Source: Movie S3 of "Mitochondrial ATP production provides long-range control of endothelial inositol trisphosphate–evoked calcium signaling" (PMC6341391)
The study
The authors image the endothelium of small mesenteric arteries from male Sprague-Dawley rats, cut open and pinned flat with the endothelial side up, and test whether and how mitochondria influence spontaneous local calcium release.

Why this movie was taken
It is part of the basic description of mitochondria in native endothelium, made before comparing their positions with calcium release sites. Mitochondria are labelled with TMRE, a dye that accumulates according to mitochondrial membrane potential (greyscale, bright = TMRE signal). Single panel, wide-field fluorescence; no drug treatment is mentioned. The clock runs from 0 to 1750 s (about 29 min), about 5 s between frames in this file; the methods give acquisition at 2 Hz. A scale bar is shown but its length is not stated.

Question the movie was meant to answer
Over about 30 min, do mitochondria in native endothelial cells keep or change their positions, and to what extent?

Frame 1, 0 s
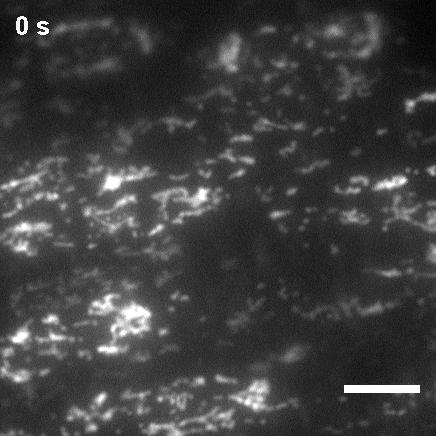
The inner lining of a small mesenteric artery is a sheet of thin endothelial cells, which in intact arteries lie elongated along the direction of flow. Cultured, proliferating endothelial cells are reported to make most of their ATP by glycolysis, but in intact rat and mouse arteries mitochondrial respiration also supports endothelial Ca²⁺ signalling and vasodilation (PMC9909368). Mitochondria could act on Ca²⁺ release by buffering Ca²⁺ or by supplying ATP or reactive oxygen species near release sites on the ER. Such local influence depends on distance, so the experiment asks whether mitochondria stay in place or travel, as they can along microtubules in cultured cells.

At the start the mitochondria are polarised, since they retain TMRE, a cation drawn in by the negative matrix potential. Most are separate dots and short rods, with some longer, branched threads, rather than one continuous reticulum. Many rods share a common orientation, probably the long axis of the cells, although cell borders are unlabelled. Dense tangles, such as the looped cluster in the close-up, are probably perinuclear pools, while sparser mitochondria occupy what may be peripheral cytoplasm. The very bright clumps need not be more polarised, because stacked mitochondria add their signal in wide-field, and the blurred ones probably lie out of focus on the uneven vessel wall. Motion cannot be judged yet.

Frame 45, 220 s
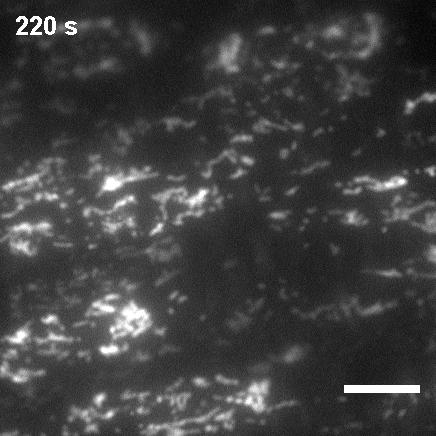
The mitochondria stay in their neighbourhoods and rearrange only locally: over nearly four minutes most rods, threads and clusters can be matched to their starting positions, and none clearly travels across a cell. Neighbours change independently, which argues against movement of the vessel wall.

The probable perinuclear tangle keeps its place, but its open loop has closed into a denser knot, and the lobe beside it has resolved into roughly parallel rods, mostly by about 110 s. A thin strand that joined the knot to the bright rod just below it until about 165 s is gone by 220 s, so this link has parted, retracted or left focus. Elsewhere, two bright neighbours now form one continuous thread, and short rods in the central group have become an arch. A nearby short rod now appears as two dots. These could be fusion and fission, but wide-field imaging cannot exclude overlap or tilting out of focus.

Tethering to the cytoskeleton or ER probably restrains these mitochondria while letting them flex. TMRE retention shows they remain polarised, so this limited travel does not reflect a general loss of membrane potential.

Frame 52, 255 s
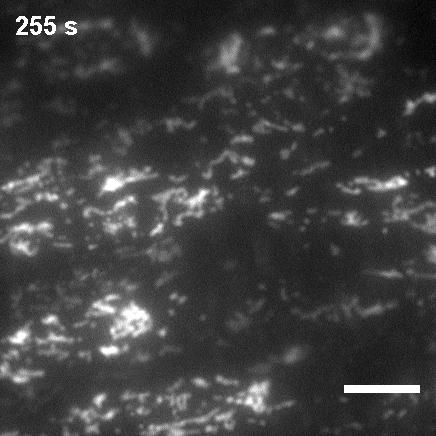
The mitochondria hold their positions over these 35 s, and changes are confined to the shape and contacts of individual organelles. The perinuclear-looking knot keeps its outline while its internal strands shift slightly, and the arch and the joined bright thread noted earlier both remain. Each image appears to average about 50 s of recording, so this interval is too short for persistence to separate fusion from chance overlap.

Beside the bright thread, a dot and a short rod now look like one curved filament, and the two dots near the arch again appear almost continuous. This weakens the earlier suggestion of fission there: a single mitochondrion bending or thinning between two brighter ends could give the same sequence. A small mitochondrion next to the knot has become more compact without moving away.

Such flexing around fixed sites fits anchored organelles, probably jostled by cytoplasmic and cytoskeletal activity, rather than motor-driven transport along microtubules. TMRE shows no general loss, so the mitochondria remain polarised.

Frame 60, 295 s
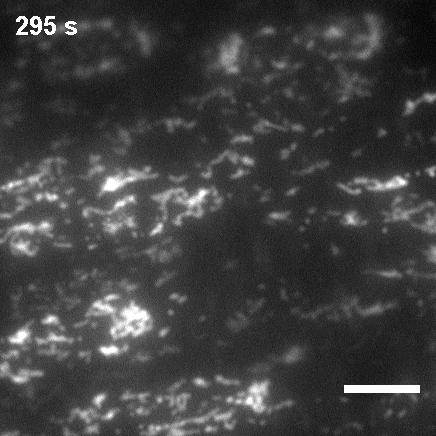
The mitochondria remain in place over these 40 s, with only small changes in the shape and contacts of individual organelles. The perinuclear-looking knot keeps its outline and inner strands, the rods in its neighbouring lobe shift slightly against one another, and the arch and the bright joined thread both persist.

The small mitochondrion beside the knot, which had become compact, now looks like a short oblique rod at the same site. Its rounding was therefore probably a reversible bend or tilt rather than the start of swelling or fragmentation. Two nearby dots now almost touch, but contact alone does not show fusion. At the edge of the central tangle, dots appear to line up into a small loop, which could equally be one filament coming into focus.

Shape thus fluctuates faster than position, as expected if tethers hold each mitochondrion at some points and leave the rest free to flex. TMRE retention shows no general depolarisation.

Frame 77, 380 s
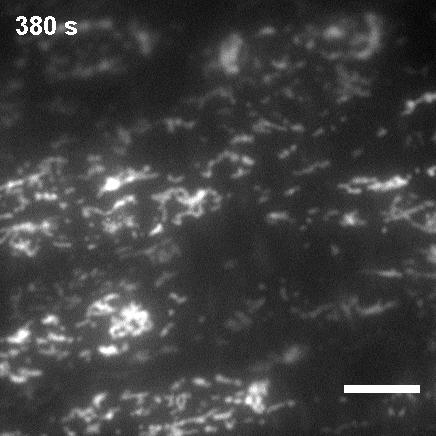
The mitochondria again keep their sites over these 85 s, while several small ones change shape where they lie. The short oblique rod beside the perinuclear-looking knot has become longer and thinner, pivoting or stretching without leaving its neighbourhood. The two nearby dots that almost touched now look like one bent rod, a link that holds through the later part of the interval. Fusion could explain it, but so could one mitochondrion flattening into focus, and TMRE cannot show whether the matrix is shared.

The small loop at the edge of the central tangle has persisted and looks more continuous, favouring a curled filament over chance alignment of dots. The knot keeps its outline, and the arch remains in place.

Individual mitochondria therefore remodel over tens of seconds while the overall arrangement lasts for minutes, probably because local tethers outlast the forces that bend them. Retained TMRE shows they remain polarised, so the lack of travel is not explained by general depolarisation.

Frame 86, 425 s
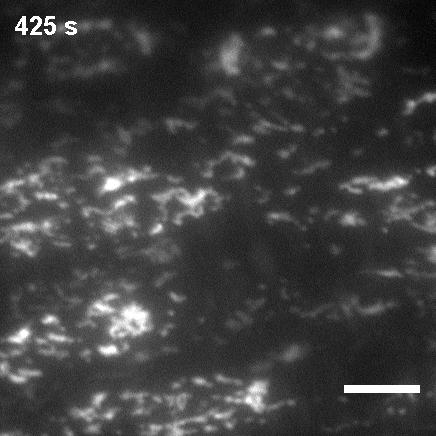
The mitochondria keep their positions over these 45 s, and remodelling is again confined to single organelles. The oblique rod beside the perinuclear-looking knot, which had stretched out, shortens and kinks from about 400 s without leaving its site. Having gone from compact to elongated and partly back, it is probably one mitochondrion flexing about an anchor rather than one being carried along a microtubule. The neighbouring bent rod, formed where two dots had met, remains joined, which makes chance contact less likely but still does not prove fusion.

On the open side of the arch, a short rod now curves up at one end and sends a faint tail across the opening, so the arch begins to look like a ring. This could be extension, bending or a tail coming into focus. The knot and bright threads stay in place.

Fine detail softens across the whole field from about 420 s, suggesting a brief shift of focus or of the vessel wall rather than swelling or depolarisation; TMRE is still retained throughout.

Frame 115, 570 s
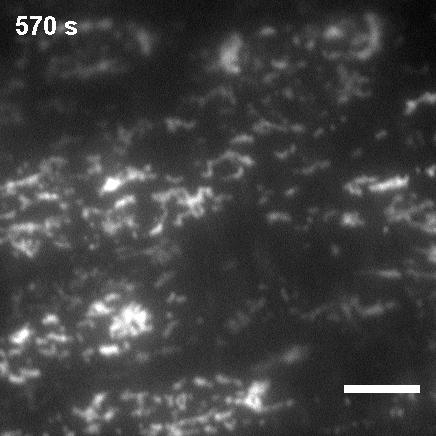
The mitochondria keep their sites for another 145 s, while links between neighbours form and loosen locally. A thin strand that has hung from the central tangle since the start, with its lower tip close to a short rod, bends toward that rod by about 500 s and runs smoothly into it by 570 s. End-to-end fusion would explain this, as would lasting contact or a dim stretch flattening into focus. The strand looks fainter where it leaves the tangle, so one attachment may be strengthening as the other weakens.

Elsewhere, the long bright thread now has a narrow gap where two bright pieces had seemed joined. This could be fission, but a separating overlap would look the same, so the earlier joined thread may have been contact without fusion. The arch has become a nearly closed ring in place, and the rod beside the perinuclear-looking knot bends into a shallow V. Fine detail is soft for much of this interval, so the smallest gaps are uncertain.

Connections therefore change over minutes without carrying mitochondria away, probably because tethers hold their positions. Retained TMRE shows they stay polarised.

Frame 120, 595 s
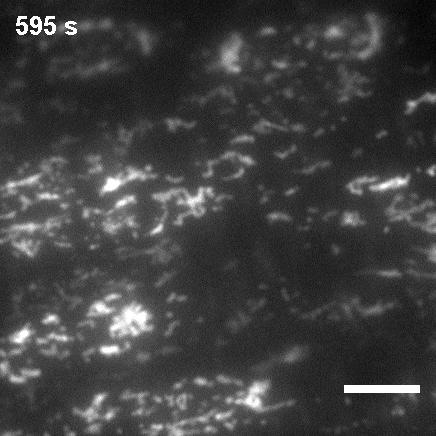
The mitochondria barely change over these 25 s: every cluster, rod and thread that can be followed keeps its site, and no organelle is seen to travel. The thin strand beside the central tangle now tapers smoothly into the short rod as a single arc, while its upper stretch toward the tangle stays thin and dim. A link that has lasted since about 500 s with this continuous shape is more likely to be a real tubule, or one mitochondrion with a thin waist, than a chance alignment, although TMRE cannot show that the matrix is shared.

The nearly closed ring, the narrow gap in the long bright thread and the shallow V beside the perinuclear-looking knot also remain. Each image appears to average about 50 s of recording, so consecutive views share much of their signal. This stillness therefore excludes lasting shifts but not brief excursions that return. Crisper outlines reflect recovery of focus rather than a rise in membrane potential; TMRE is retained throughout.

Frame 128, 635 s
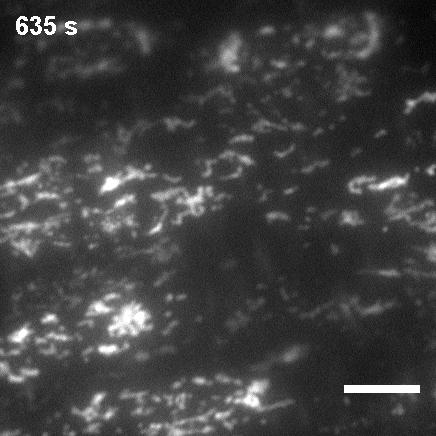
The mitochondria hold their arrangement over these 40 s, with changes limited to a few small organelles. Next to the perinuclear-looking knot, the bent rod that formed where two dots had met now looks like two dots again, clearer from about 615 s. This could be fission, but a thin bridge tilting out of focus or two touching mitochondria parting would look the same. The earlier inference that the lasting join argued against chance contact is therefore weaker: it may have been a contact that held for minutes without fusion.

The nearby V-shaped rod straightens somewhat at its site. Beyond the ring, a short kinked rod smooths into a shallow curve, and across the field the hooked end of a bright mitochondrion curls tighter, as expected of flexible organelles probably held at a few points.

The nearly closed ring persists. The thin strand remains continuous with the short rod, but its upper end is now barely linked to the central tangle. A very small common shift of the whole field, made in one step, is movement or realignment of the image, not transport. TMRE is retained, so the mitochondria stay polarised.

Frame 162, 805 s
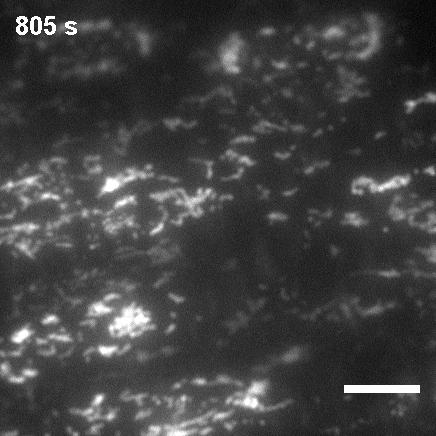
The mitochondria keep their sites for almost three more minutes, while contacts between neighbours form and break locally. Beside the perinuclear-looking knot, the two dots that had separated form one short oblique rod by 805 s. This join, split and rejoin at one site fits either repeated contact between tethered neighbours or a single mitochondrion with a thin waist that moves in and out of focus. Fusion and fission cycles remain possible but untested by TMRE.

The nearly closed ring has opened by about 695 s: its near side now stands apart as a branched piece, so the ring was probably several touching mitochondria or a loop that has since parted. The thin strand below the central tangle stays with the short rod, but its other end has come away from the tangle by 805 s. It has thus exchanged one attachment for the other without moving. Across the field, the hooked mitochondrion has curled against its neighbouring rod.

At the lower edge of the field, TMRE signal in one cluster begins to rise from about 770 s while other clusters stay steady, through clustering, local hyperpolarisation or a bright object at the margin. The field-wide softening at about 735–795 s recovers, so it was not depolarisation.

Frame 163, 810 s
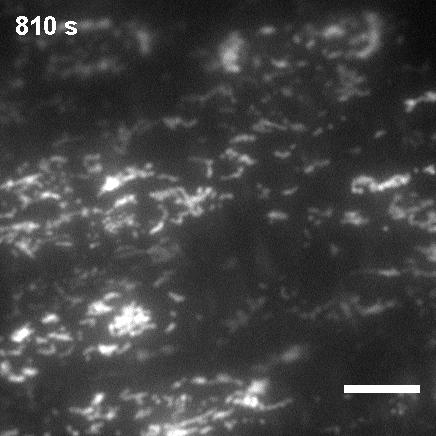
The mitochondria do not visibly rearrange over these 5 s. The perinuclear-looking knot, the short oblique rod beside it, the opened ring with its branched piece and the curled mitochondrion across the field all keep their shapes and contacts. At the lower edge, the cluster that has begun to gain TMRE signal brightens slightly further in place. Clusters in different cells shift together by about one hundredth of the scale bar in a single step, which is movement or realignment of the whole image rather than transport of organelles.

The stillness says little about fast motion. Each image appears to average about 50 s of recording, so images 5 s apart share most of their signal, and rapid jitter or a brief motor-driven run would be smeared out. The evidence that mitochondria stay put comes instead from comparisons over minutes, which already show most of them still at their starting sites. In cultured cells, directed runs can reach several hundred nanometres per second (PMC3884171), and a lasting run at that speed would have left a visible displacement by now. TMRE retention shows the mitochondria remain polarised.

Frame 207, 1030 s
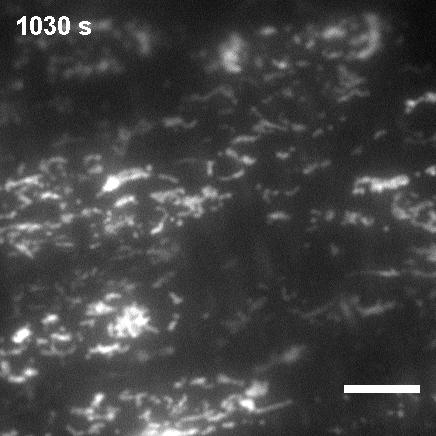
The mitochondria keep their sites for another 220 s while changing shape and contacts, so positional stability now extends past 17 minutes. Near the central tangle comes the clearest candidate for fission so far: the tip of its lower arm pulls away by about 945 s and remains as two separate dots. Thinning of a bridge out of focus is still possible. The strand beside it keeps its link to the short rod, while its free upper end curls away from the tangle. The branched piece from the opened ring is now a short rod with a faint thread leading away.

The perinuclear-looking knot extends a thin tail by about 995 s, as the oblique rod and nearby dot draw into near contact and the rod beyond them bends. Below the knot, a bright rod and its neighbours form an almost continuous line. Across the field, the curled mitochondrion flattens against its neighbouring rod into a thick bundle with a forked end.

At the lower edge, TMRE signal climbs to about 1.6 times its starting level by 875 s, then partly falls back. A change confined to one cluster could be gathering, local hyperpolarisation or bright material entering at the margin. Elsewhere TMRE retention argues against depolarisation.

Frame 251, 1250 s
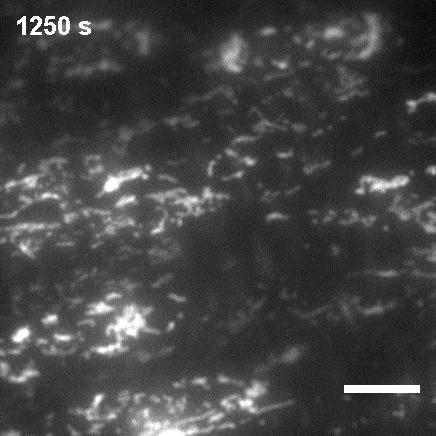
The mitochondria keep their neighbourhoods for another 220 s, extending positional stability to almost 21 minutes, while their contacts and bends continue to change. A bright strand now links the perinuclear-looking knot to the rod just below it, appearing by about 1215 s and still present at 1250 s. A similar link lay there during the first three minutes, so this may be a contact that recurs between neighbours held close together. TMRE cannot show fusion.

Beside the knot, the oblique rod and dot that had drawn together separate again, further weakening any case for lasting fusion there. The kinked rod beyond them opens through a shallow V into a nearly straight rod. Near the central tangle, the upright rod of the opened ring bends in at its top by about 1140 s, rounding the outline again. The strand stays with its rod and apart from the tangle. Across the field, the flattened bundle bows into an undulating, partly looped shape.

Such reversible changes fit flexible organelles held at a few sites, probably by cytoskeletal or ER tethers. TMRE signal at the lower edge rises again to a second peak near 1200 s, while retention elsewhere argues against general depolarisation.

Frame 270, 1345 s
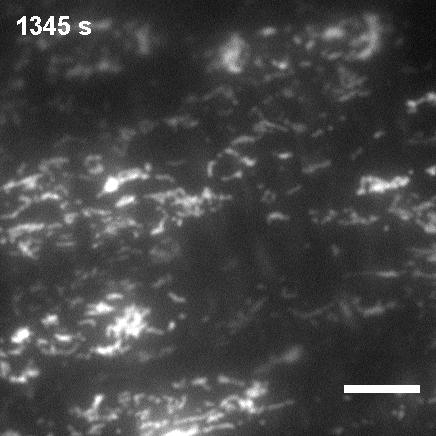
The mitochondria keep their sites for another 95 s, past 22 minutes, and the changes are again bends and contacts within each neighbourhood. Near the central tangle, the pieces of the opened ring, which had already begun to bend together, are bridged along the top by about 1310 s, leaving a rounder, almost closed outline. Its reopening and reclosing fits flexible neighbours held close together better than permanent separation. Just beyond, a small group of faint dots rounds into a tiny ring by about 1330 s, although a flat loop tilting into focus would look the same.

The perinuclear-looking knot keeps its outline, but the strand linking it to the rod below is less distinct by 1345 s, so that contact may be temporary. The adjacent small mitochondrion becomes rounder in place. Across the field, the undulating bundle opens more of a loop at one end without moving away.

Local forces probably bend these organelles between anchors. Retained TMRE shows they remain polarised, and these isolated rings do not amount to general swelling or fragmentation.

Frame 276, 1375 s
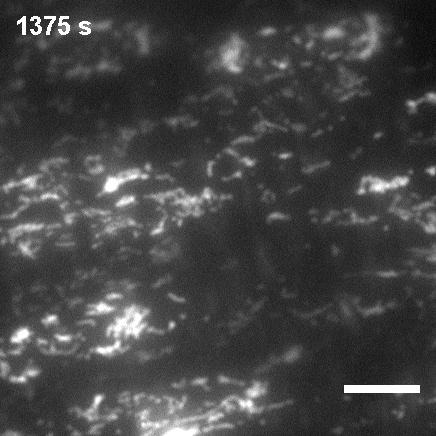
Most mitochondria stay at their sites and rearrange very little over these 30 s. The perinuclear-looking knot keeps its outline, the small rounded mitochondrion beside it stays compact, and the almost closed outline near the central tangle keeps its shape and small gaps. The tiny ring just beyond also remains, and across the field the bundle keeps its loop. The thin strand stays joined to its rod. Because each image appears to average about 50 s of recording, this stillness excludes lasting shifts but not brief movements that return.

The main change is at the lower edge of the field, where TMRE signal starts to rise again after about 1355 s, the third such rise there. Neighbouring rods in that cell keep their places as it brightens, so drift of the tissue is an unlikely cause. Repeated rises could mean bright mitochondria shifting at the margin or fluctuating potential; TMRE alone cannot separate these. Elsewhere TMRE retention shows no general depolarisation.

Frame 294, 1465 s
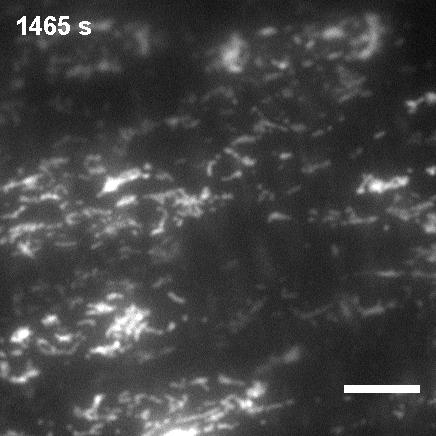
The mitochondria keep their sites for another 90 s, now past 24 minutes, with modest local remodelling. Inside the perinuclear-looking knot, strands settle into clearer oblique, roughly parallel rods without spreading outward, so even crowded mitochondria can shift against one another within a fixed pool. The rounded mitochondrion beside it lengthens again into a short oblique rod, another reversal that fits bending or tilting in place rather than swelling. To the other side of the knot, a thin U-shaped mitochondrion shows a more distinct folded end.

Near the central tangle, the tiny ring loses its closed outline and becomes a few dots; it may have uncurled, fragmented or tilted, so it was probably not a stable ring-shaped organelle. Across the field, the bundle's loop fills in and looks more compact. The almost closed outline persists, and the thin strand stays with its rod.

At the lower edge, TMRE signal peaks near 1405 s and falls back by 1465 s, so its brightness fluctuates over about a minute. Elsewhere local forces probably bend tethered organelles without net transport, and TMRE retention shows they remain polarised.

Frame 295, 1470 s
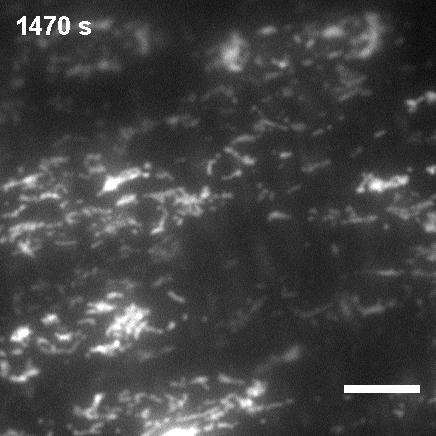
The mitochondria do not visibly rearrange over these 5 s. The oblique strands in the perinuclear-looking knot, the short rod beside it, the folded U-shaped mitochondrion and the almost closed outline near the central tangle all keep their shapes and contacts. The former tiny ring is still a few dots, and uncurling, tilting and fragmentation remain indistinguishable. Across the field, the compact bundle is also unchanged.

Clusters in different cells shift together very slightly in one step, which is movement or realignment of the whole image rather than transport. As in the earlier 5 s comparison, the two images share most of the recording averaged into them, so they cannot exclude brief runs or jitter. The case for fixed positions rests on the longer comparisons, now over 24 minutes. Tethers probably still hold these organelles, and retained TMRE shows they remain polarised.

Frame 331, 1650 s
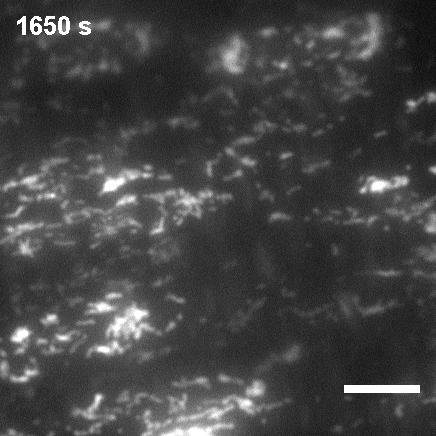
The mitochondria keep their sites for another three minutes, past 27 minutes, while their links and bends change again within each neighbourhood. Beside the perinuclear-looking knot, the thin U-shaped mitochondrion loses its connecting stretch by about 1560 s, leaving its folded end and far arm as separate pieces close to where they were. Fission would explain this, but so would thinning or tilting of the bridge out of focus. On the knot's other side, the short rod and nearby dot draw into a curved row with the knot's tail, a local shift of probably less than one organelle length, with gaps remaining.

On the far side of the central tangle, a hooked filament rounds into a small oval loop by about 1560 s and holds it to 1650 s. The thin strand stays with its rod. The almost closed outline becomes more angular and gapped.

Parting and gathering thus occur side by side within fixed neighbourhoods, probably because local forces act on tethered organelles. TMRE retention argues against general depolarisation.

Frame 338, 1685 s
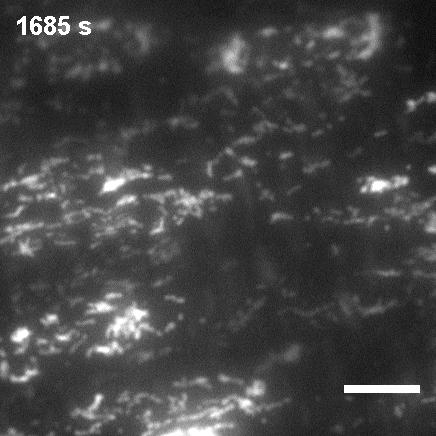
The mitochondria hold their sites over these 35 s, past 28 minutes, with remodelling limited to a few small organelles. Beside the perinuclear-looking knot, the knot's tail, the short rod and the neighbouring dot keep their curved row with only slight changes in the gaps between them. They are close but still distinct, so nothing yet suggests fusion. The separate rod just beyond them, nearly straight at 1650 s, lies flatter and gains a shallow kink by about 1670 s, keeping it to 1685 s, as expected of a flexible mitochondrion bending about a held point.

The knot, the bright threads and the compact bundle across the field are essentially unchanged. Near the central tangle, one side of the rounded outline now runs more continuously into its top piece, by contact or by a thin stretch coming into focus.

Local forces probably still bend tethered organelles without transporting them. Retained TMRE argues against general depolarisation.

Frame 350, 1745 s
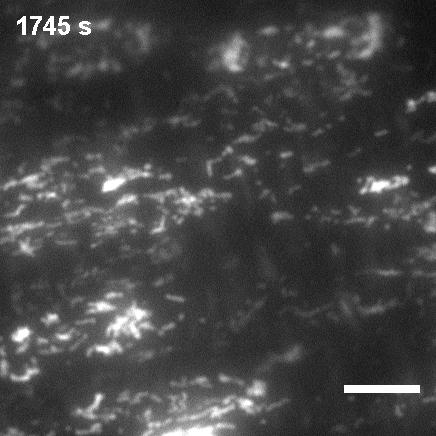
The mitochondria keep their sites for this last minute, so the arrangement has now held for about 29 minutes while individual organelles still bend and exchange contacts. Beside the perinuclear-looking knot, the rod with the shallow kink straightens by about 1725 s, another reversible bend in place. The bead at the end of the knot's thin tail separates from it by about 1720 s and joins the neighbouring short rod by 1745 s. A tubule tip may have passed from one to the other by fission and fusion, but overlap or tilt could look the same. Within the knot, a lower limb becomes more distinct.

Near the central tangle, the almost closed outline loses one contact, and the bundle across the field flattens and lengthens slightly without leaving its place. The thin strand stays joined to its rod and apart from the tangle it first hung from.

Mitochondria here therefore flex and reconnect over distances of about an organelle length but do not travel, probably because they are tethered. Such fixed positions could keep them near, or away from, particular Ca²⁺ release sites. Retained TMRE argues against general depolarisation.

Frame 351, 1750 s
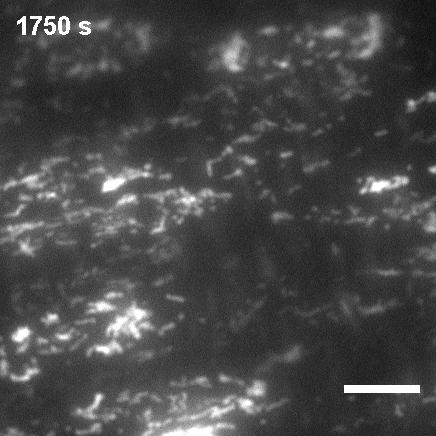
The mitochondria do not visibly rearrange over these last 5 s. The straightened rod beside the perinuclear-looking knot, the knot's shortened tail, the longer short rod next to it and the bundle across the field all keep their shapes. The two images share most of the recording averaged into them, so this adds little about fast motion. The whole field brightens slightly and equally, background included, which is a change in recorded light rather than in membrane potential.

Over the full 29 minutes, most mitochondria that can be followed stay in their neighbourhoods, typically within about 3% of the scale bar of where they began. They bend, touch and separate over tens of seconds to minutes, without sustained runs across a cell. In native vascular smooth muscle, too, most mitochondria show only restricted Brownian displacement, whereas cultured cells often show directed transport (PMC3884171). The cells thus keep a nearly fixed mitochondrial layout, so a map of positions made at one time should stay useful for comparison with Ca²⁺ release sites. Tethering to the cytoskeleton or ER remains a guess, since the movie shows confinement but not its cause. Retained TMRE shows that this stability occurs in polarised mitochondria.

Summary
Endothelial cells of this intact artery keep a nearly fixed mitochondrial layout while individual organelles change shape. TMRE retention shows that most visible mitochondria stay polarised throughout. At 0 s they are dots, rods, threads and dense, probably perinuclear clusters, many aligned along what is probably the cells' long axis.

By 220 s the looped strands of the brightest cluster have closed into a knot; by 1465 s they look like oblique, roughly parallel rods at the same site. Near the central tangle, rods form an arch by 220 s, a nearly closed ring by 570 s and an open outline by about 695 s, which rounds again between about 1140 and 1310 s. A thin strand from the tangle joins a short rod by 570 s and has come off the tangle by 805 s; the tip of the tangle's lower arm parts as two dots by about 945 s. Across the field, bright pieces join into a thread by 220–425 s, one end curls by 810 s, and they end as a shorter, compact bundle.

Shapes change over tens of seconds to minutes. Each image appears to average about 50 s, so faster motion is not resolved. Tethers to cytoskeleton or ER probably confine the organelles, but the cause is not shown.

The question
Most trackable mitochondria keep their positions for 29 minutes, moving only locally. Where local patterns can be matched between 0 and 1750 s, the typical shift is about 3% of the scale bar. The knot, central tangle, bright threads and isolated rods can be matched between 0, 425, 810, 1465 and 1750 s. Most changes are bends, contacts and separations within about an organelle length. The largest clear shift is in the bundle across the field, whose outer end draws inward by roughly a quarter of the scale bar. No sustained run across a cell is seen. Native vascular smooth muscle behaves similarly, with mostly restricted displacement, unlike cultured cells (PMC3884171).

The movie answers the positional question clearly for this field over minutes. The extent is only partly answered: the bar's length is unstated, cell borders are unlabelled, dim or crowded mitochondria cannot be followed, and averaging would hide brief runs that return.

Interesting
1. Several neighbouring mitochondria across the field join and compact rather than simply flexing: separate at 0 s, a thread at 425 s, curled at 810 s, compact by 1465–1750 s. This could be fusion followed by coiling, or crowding without fusion. I am confident of the shortening, not of fusion. Matrix photoactivatable GFP with confocal stacks would test it.

2. Mitochondria at the lower edge of the field brighten from about 770 s to roughly 1.6 times their starting signal by 875 s, then fluctuate, with further peaks near 1200 and 1405 s, and stay bright to 1750 s. Neighbouring rods keep their places, so tissue drift is unlikely. Local hyperpolarisation, clustering, a focus change or a bright object at the margin could explain it. The brightening is clear; its cause is not. Ratioing TMRE to a potential-independent mitochondrial marker in stacks, with the field shifted to include the source, would separate these.

3. Rods near the central tangle keep outlining the same dark space throughout, even as contacts break. They may surround another organelle or be held by shared tethers; I have low confidence in either. Nuclear, ER and microtubule labels, then microtubule disruption, would test this.

